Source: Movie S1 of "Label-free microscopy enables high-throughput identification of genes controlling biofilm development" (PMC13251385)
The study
The authors film bacterial cultures in microtiter plates by low-magnification brightfield microscopy, without stains or washing, and use image analysis to measure surface-attached communities (biofilms) over time in several species.

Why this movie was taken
It is part of the first description of the method, in Vibrio cholerae. The strain carries Pbad-vpvC W240R on its chromosome, an arabinose-inducible gene for a constitutively active diguanylate cyclase. Here no arabinose is added, so the strain is meant to stand in for wild type; a separate movie shows it induced. Dilute cultures (about 10,000 cells/mL) were grown without shaking in minimal medium at 30 °C and viewed at the bottom of the well. There is no fluorescent marker: greyscale shows transmitted light, and regions that scatter more light look darker. Local contrast and overall background are normalised for display, so overall brightness is not a measure of growth. Dust specks can also appear dark. Single panel, one frame every 30 min, printed clock 00:00 to 20:00 h. Scale bar 200 µm. The objective is probably 10x (not stated for the movie).

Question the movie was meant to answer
How does the culture at the bottom of the well change over 20 h without induction, and when?

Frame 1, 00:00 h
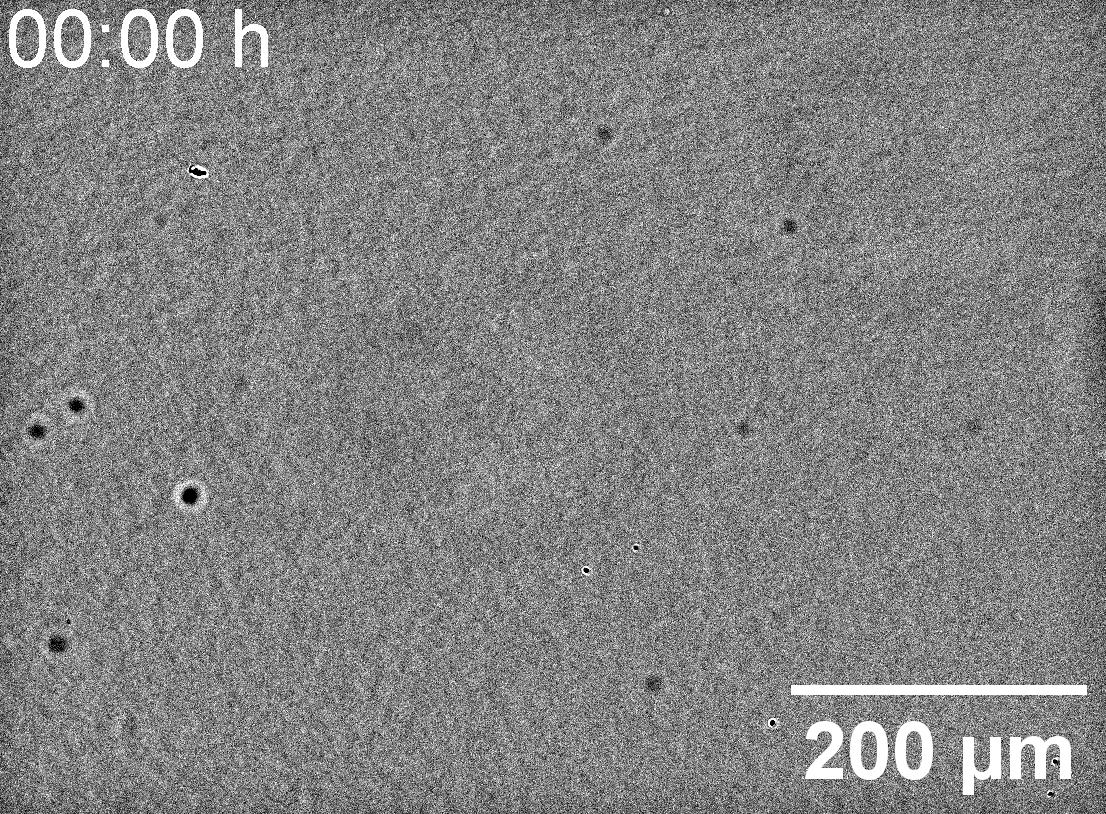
Vibrio cholerae is a curved, rod-shaped bacterium that swims with a single polar flagellum and can settle on a surface as a biofilm. From other work, swimmers attach with the help of MSHA pili. A rise in the second messenger cyclic di-GMP, acting through VpsR and VpsT, then suppresses motility and turns on Vibrio polysaccharide and the matrix proteins RbmA, RbmC and Bap1, so daughter cells stay together as clusters. At high density, quorum sensing through HapR represses matrix genes and favours dispersal.

This strain could override that control by making the always-active cyclase VpvC W240R, but without arabinose its own enzymes should set cyclic di-GMP, apart from any promoter leak. The movie therefore asks whether and when a near-wild-type culture builds biofilm on the well floor, and whether it keeps it.

At 0 h the floor carries no recognisable community: the background is featureless grain. At the stated inoculum, only about ten cells would lie above this field if the medium is a few millimetres deep, and single cells would hardly register. The few sharp or blurred dark spots are probably dust or debris, too large for lone cells and too early for clusters; if so, they should persist without growing.

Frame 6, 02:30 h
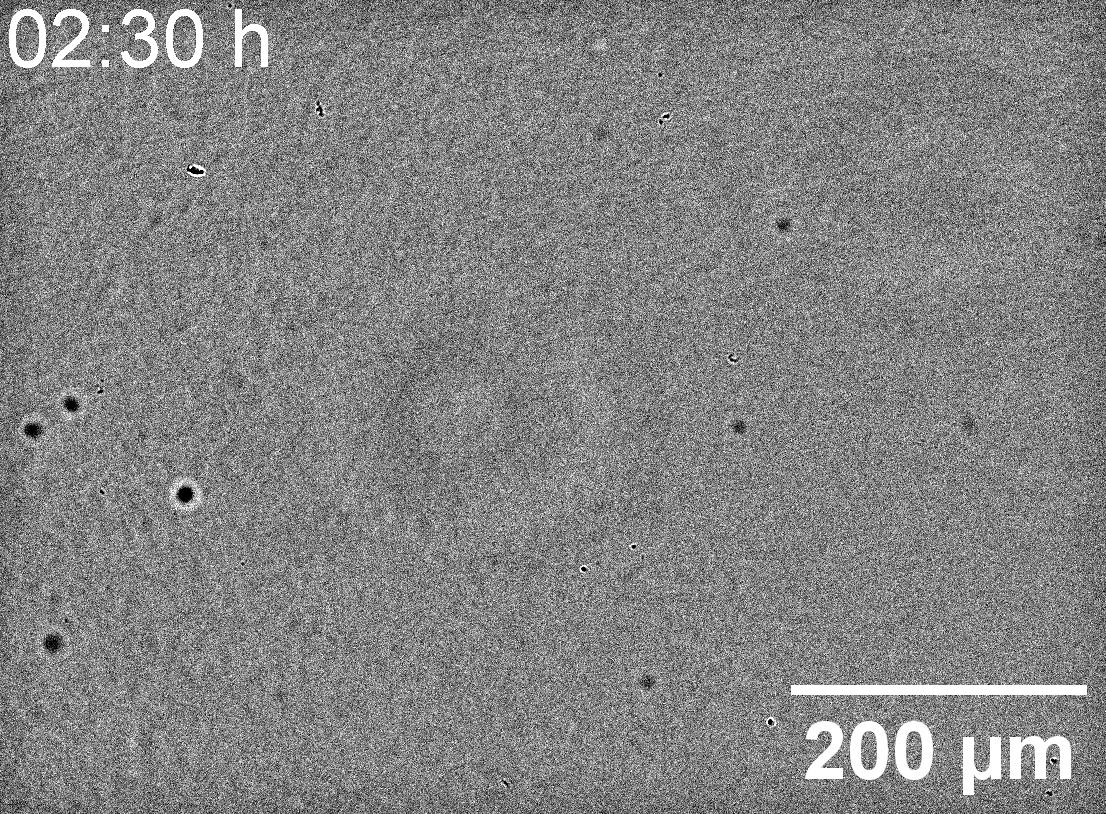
The first cells have settled on the floor and are already growing there, although the culture is still too sparse to build a visible community. Even with hourly doubling, which is optimistic for minimal medium, 2.5 h would turn about ten cells above this field into fewer than a hundred, most of them probably still swimming.

About six founders appear between 0.5 and 2 h and then keep their places, probably held by pili. Several enlarge from one frame to the next. One is a spot under 3 µm at 0.5 h, a bent body about 7-8 µm long at 2 h and two separate pieces by 2.5 h. Another changes from a single short rod at 1 h to a kinked and then irregular group near 10 µm long. Elongation followed by separation is what division in place would produce, so these are most likely living cells and their first daughters rather than debris. One founder that lands at 2 h is still a single rod, so the cells do not divide in step. Matrix is not shown.

The original dark spots persist without growing, which supports the dust reading. The faint broad ring is probably uneven background, not a bacterial layer.

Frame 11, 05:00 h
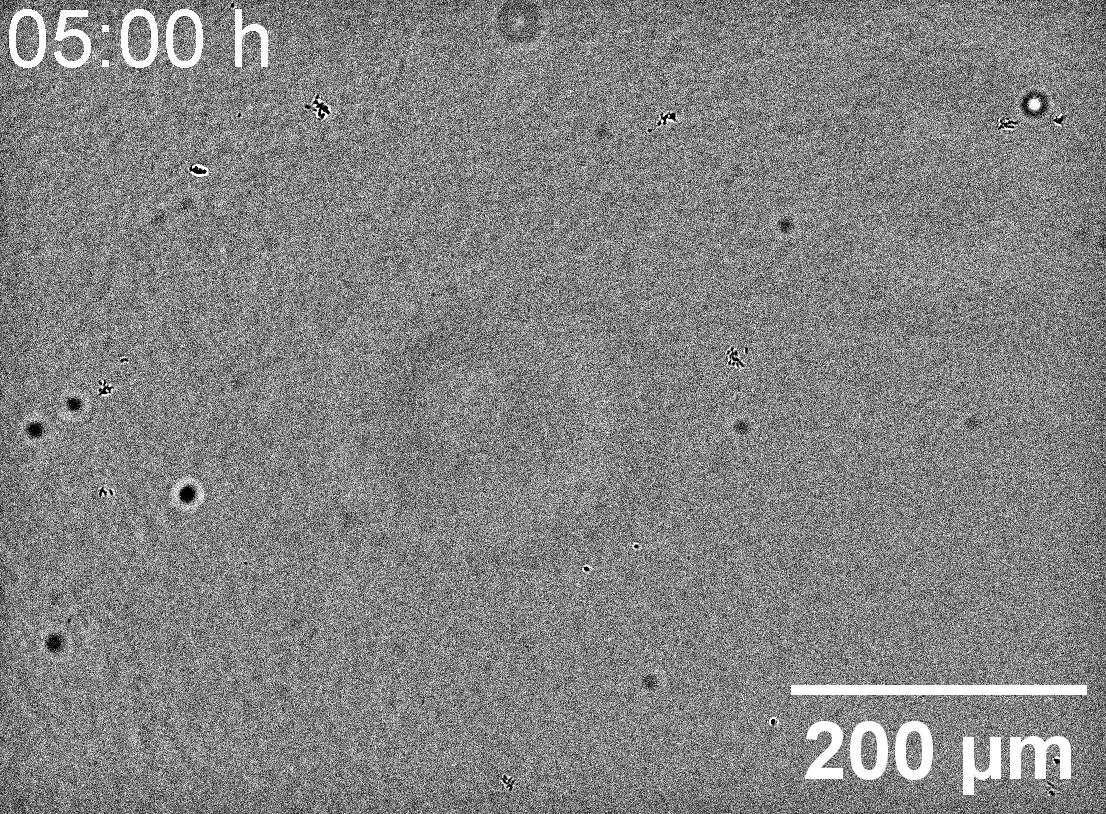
The attached bacteria are now founding microcolonies. About half a dozen founders have become loose patches of short, dark, rod-like elements, with growth clearest from about 4 h. One patch widens from roughly 7 to 15 µm and a smaller one, a single rod until about 4 h, from about 3 to 10 µm. A roughly fourfold gain in area would mean about two doublings in 2.5 h, if cells spread in one layer.

Daughters stay beside their siblings, so they probably keep low motility and are held by pili, early matrix or both; the open packing suggests little matrix-driven compaction yet, but brightfield cannot show it.

Two other groups arrive ready-made. One, about 10 µm across, is absent at 4 h and present at 4.5 h, and a second of about 8 µm appears close to it by 5 h. Both are too fast for growth from one cell, so cells probably settled there together. The compact dark bodies stay unchanged, consistent with dust. The new haloed objects are out of focus and unidentified.

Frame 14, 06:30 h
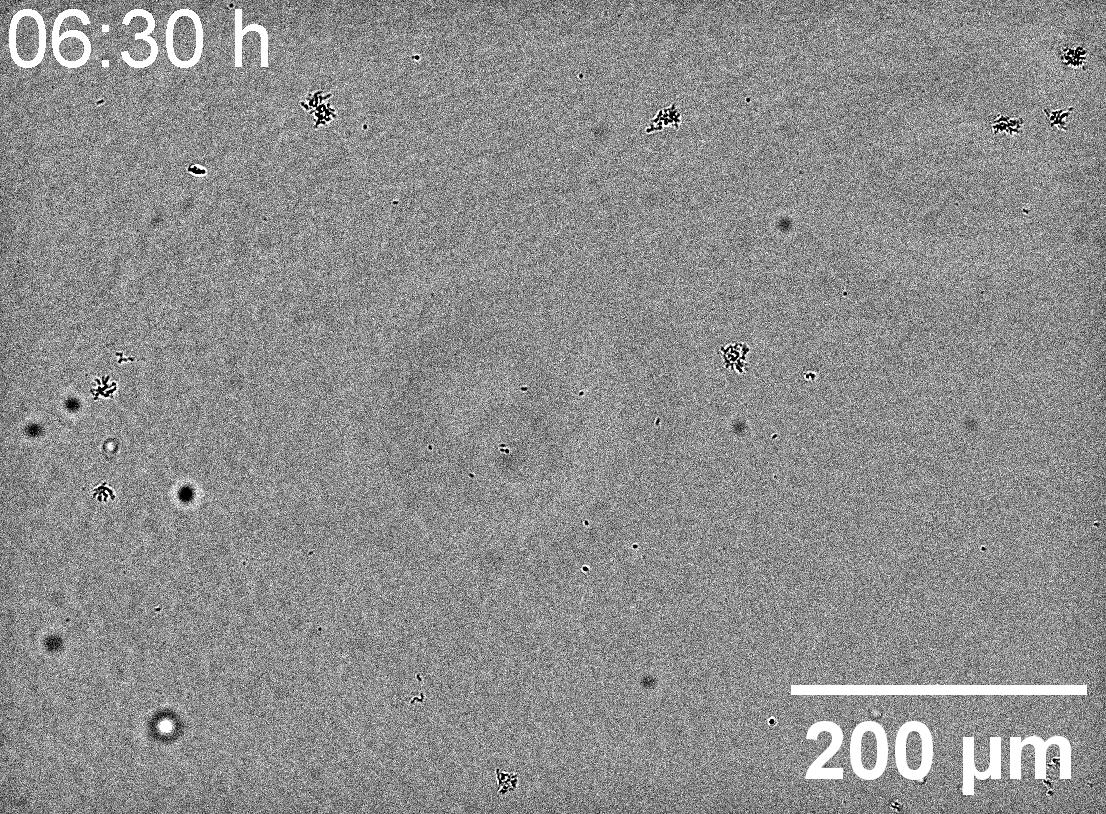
The culture is now colonising the floor in two ways: established microcolonies keep dividing in place, and new founders are arriving from the liquid. Two of the larger groups widen from roughly 15 to 22-24 µm, a little over one doubling in area in 1.5 h. Individual rods can still be made out, many at the rim pointing outward, so these colonies are probably still thin and loosely packed.

Single cells become much more common, from a few at 5.5 h to a couple of dozen now, most likely because the swimming population has grown and meets the surface more often; daughters leaving microcolonies could contribute. A few newcomers have already become groups of two to four cells, so attachment is followed by division.

One microcolony, absent at 5 h, is about 10 µm wide at 5.5 h and then grows. The haloed object nearby vanished in that interval, so it may have been a floating clump that settled; this would explain some of the earlier unidentified objects.

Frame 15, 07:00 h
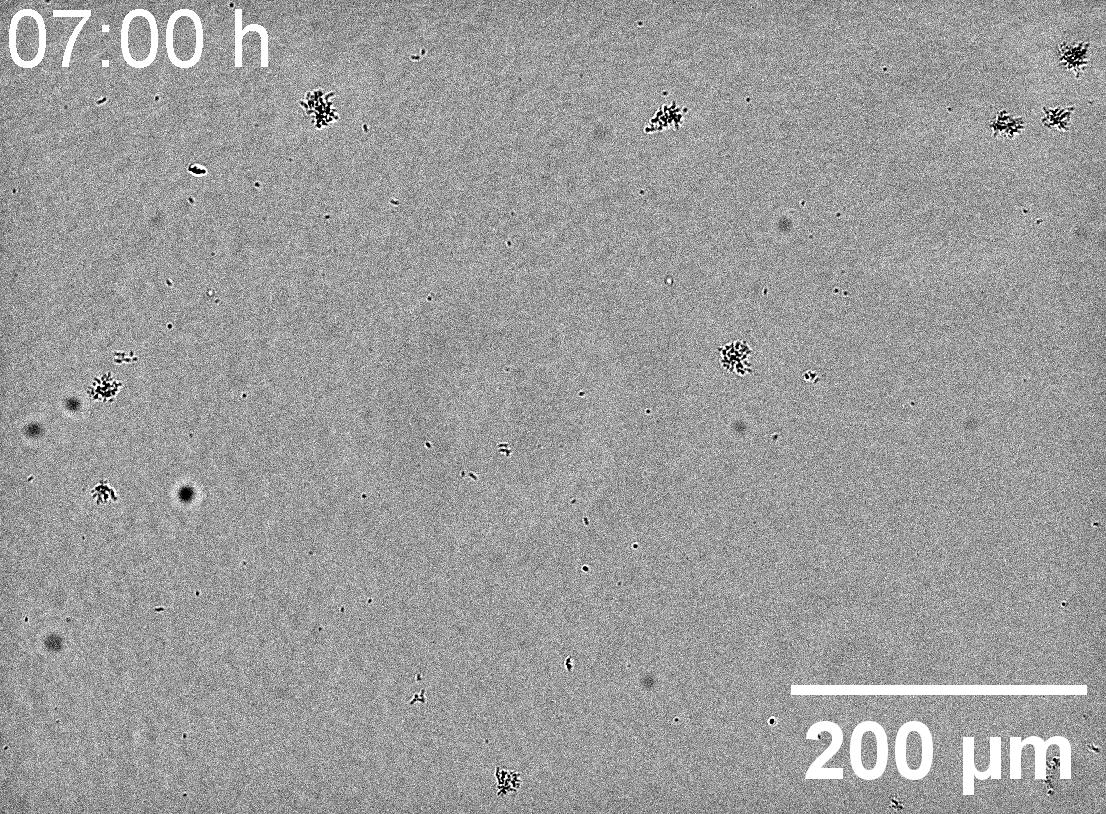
The floor is now gaining cells faster by arrival from the liquid than by growth in place. One clear microcolony widens from about 20 to 23 µm, roughly 40% more area in 30 min, which fits a doubling time near one hour. Lone cells, however, rise from a couple of dozen to about fifty, too fast for division alone. Recruitment from a growing swimming population probably supplies most of them.

Many contacts look reversible: several lone cells seen at 6.5 h are gone, while others appear elsewhere. They may have detached, crept along the surface, or been swimmers caught passing the floor. Those that stay can divide: groups of two to four become small open clusters, some with siblings lying side by side.

The larger microcolonies fill in yet keep ragged rims, so growth continues without evident loss. Two haloed objects left without a microcolony replacing them, so they were probably floating, and not every one settles nearby.

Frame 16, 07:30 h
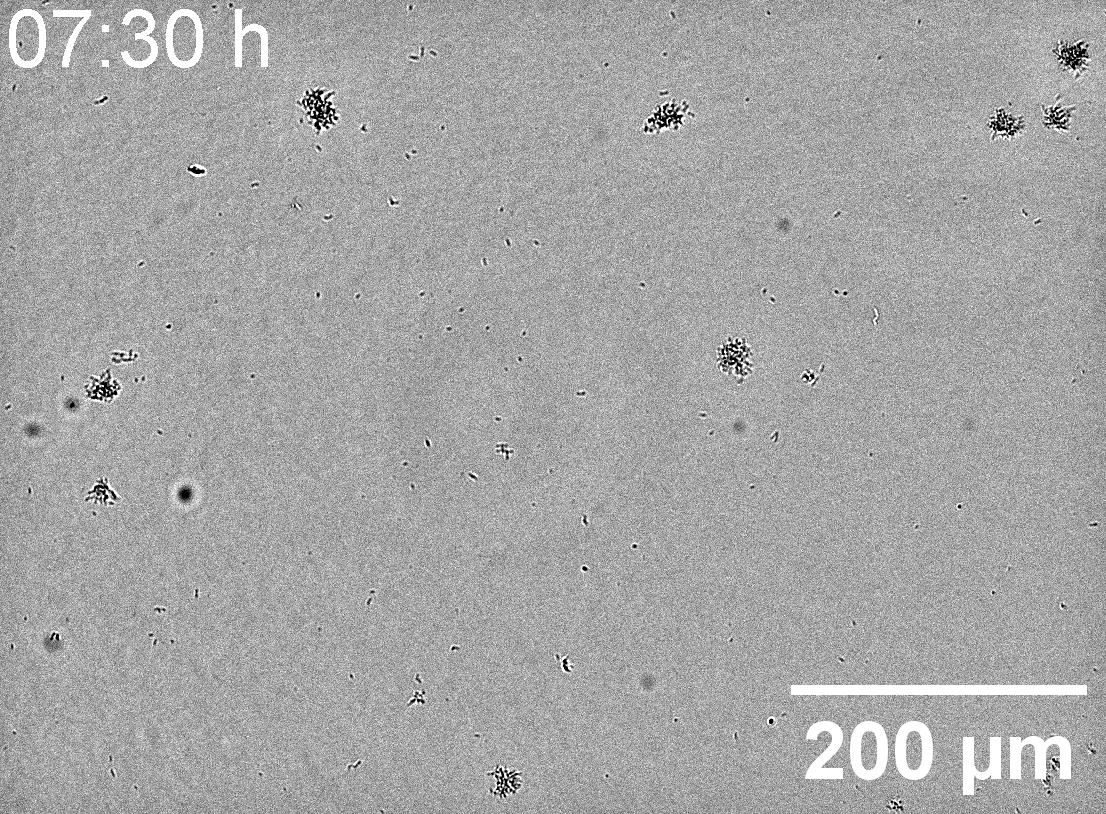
Recruitment continues to outpace growth in place, and most of the floor is now sprinkled with founders. Lone cells and pairs approach a hundred, close to twice the 7 h count; one-hour doubling alone would give only about 40% more, so arrivals from the swimming population probably make up the difference.

The newcomers have two fates. Several lone cells from 7 h have gone, again suggesting reversible contact, but others keep their place and lengthen or become pairs, some with siblings at an angle. Those have probably committed to surface growth, perhaps because pili hold them and cyclic di-GMP is rising, which brightfield cannot show.

The established microcolonies expand modestly, one from about 25 to 28 µm, while gaps inside close and rods still splay from the rim. Daughters thus fill space inside as well as extending outward; some may be starting to overlap, but compaction by matrix is not demonstrated. No microcolony visibly disperses.

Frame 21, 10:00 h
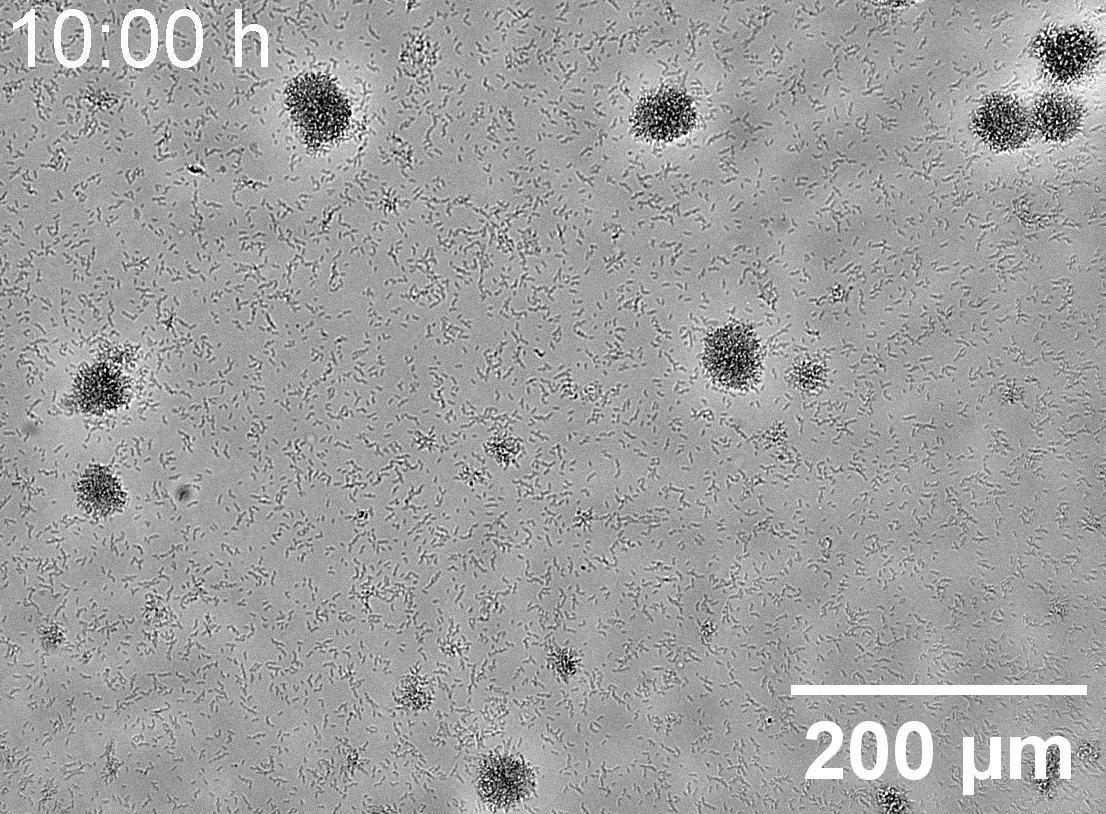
The culture is now growing in two forms: microcolonies that thicken as well as widen, and a sparse carpet of single cells between them. Surface cells and small groups rise from about a hundred to well over a thousand, most steeply after 8.5 h. One-hour doubling would give only about sixfold, so the dense swimming population probably still supplies many arrivals.

The large central microcolony widens from about 25-28 to 41-47 µm, not quite tripling its area, and its core darkens until rods are hard to separate. Its smaller neighbour goes from roughly 11 to 25 µm, about fivefold in area, near hourly doubling in a single layer. The larger colony's daughters are therefore probably stacking upward, which in other work depends on matrix, though slower division could contribute.

Neighbouring colonies begin to touch, and one absorbs an adjacent small group. Some founders form new loose clusters, while most remain scattered. No colony visibly disperses.

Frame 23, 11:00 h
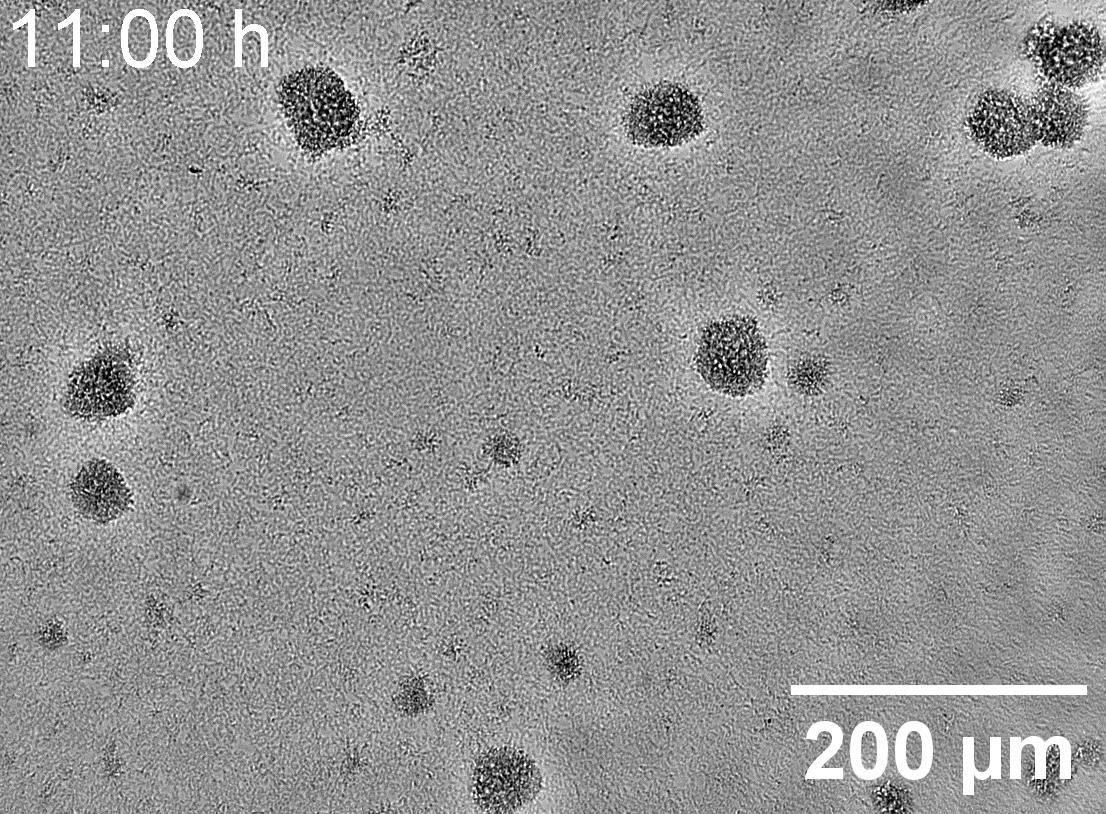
The cells between the colonies are crowding into a nearly continuous layer, while the microcolonies keep growing within it. At 10 h single rods still had open floor around them; by 10.5 h they form a dense mesh, and by 11 h a fine, almost gap-free texture hides individual cells. One hourly doubling would probably leave more bare floor, so recruitment from the liquid likely still adds to division. Swimmers packed just above the floor could produce part of this texture, so a confluent attached monolayer is not proven.

The large central microcolony widens from about 41-48 to 49-55 µm, roughly 35-40% in area, and its smaller neighbour gains about 30%. Daughters may be stacking upward, or division may be slowing as nutrients or oxygen run short. Rims look smoother, and three neighbouring colonies now meet. Small loose clusters fade into the carpet but mostly keep their places, so crowding probably masks them; this is not evidence of dispersal.

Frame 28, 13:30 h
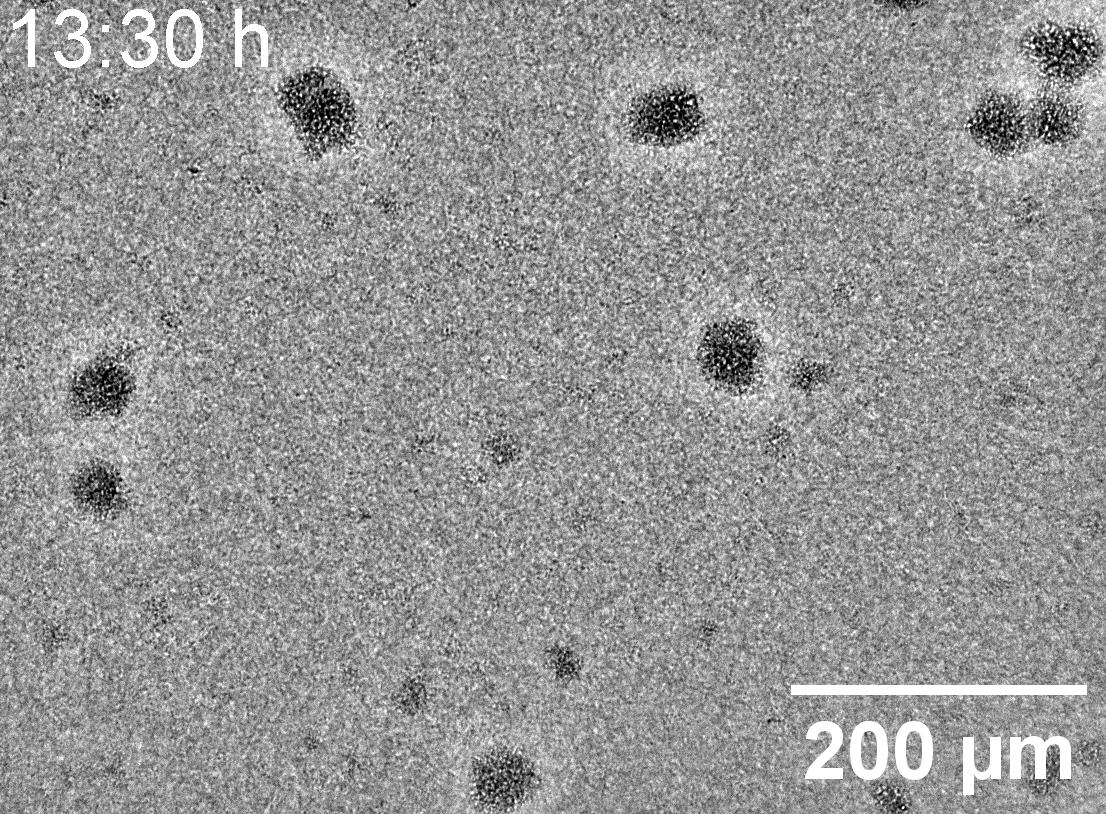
The microcolonies stop expanding and then begin to lose ground, so biofilm growth has probably given way to early dispersal. The large central colony reaches its greatest size around 11.5-12 h, then shrinks to about 45-52 µm by 13.5 h. A neighbour on the far side of the field falls from about 44 to 36 µm, roughly a third of its area. Most loss comes after 12.5 h and at the rims, which turn ragged around dark cores; gaps reopen between the three touching colonies, and many small clusters fade.

Peripheral cells are probably leaving while better-held cores remain. In other work, high-density HapR signalling and starvation lower cyclic di-GMP and matrix expression, favouring release; neither is visible here. Compaction could also shrink colonies.

From 12 to 12.5 h, coarse mottling replaces the fine cell mesh, most likely because a dense swimming population scatters light. This may hide thin rims and exaggerate the loss, and it leaves the carpet's fate unclear.

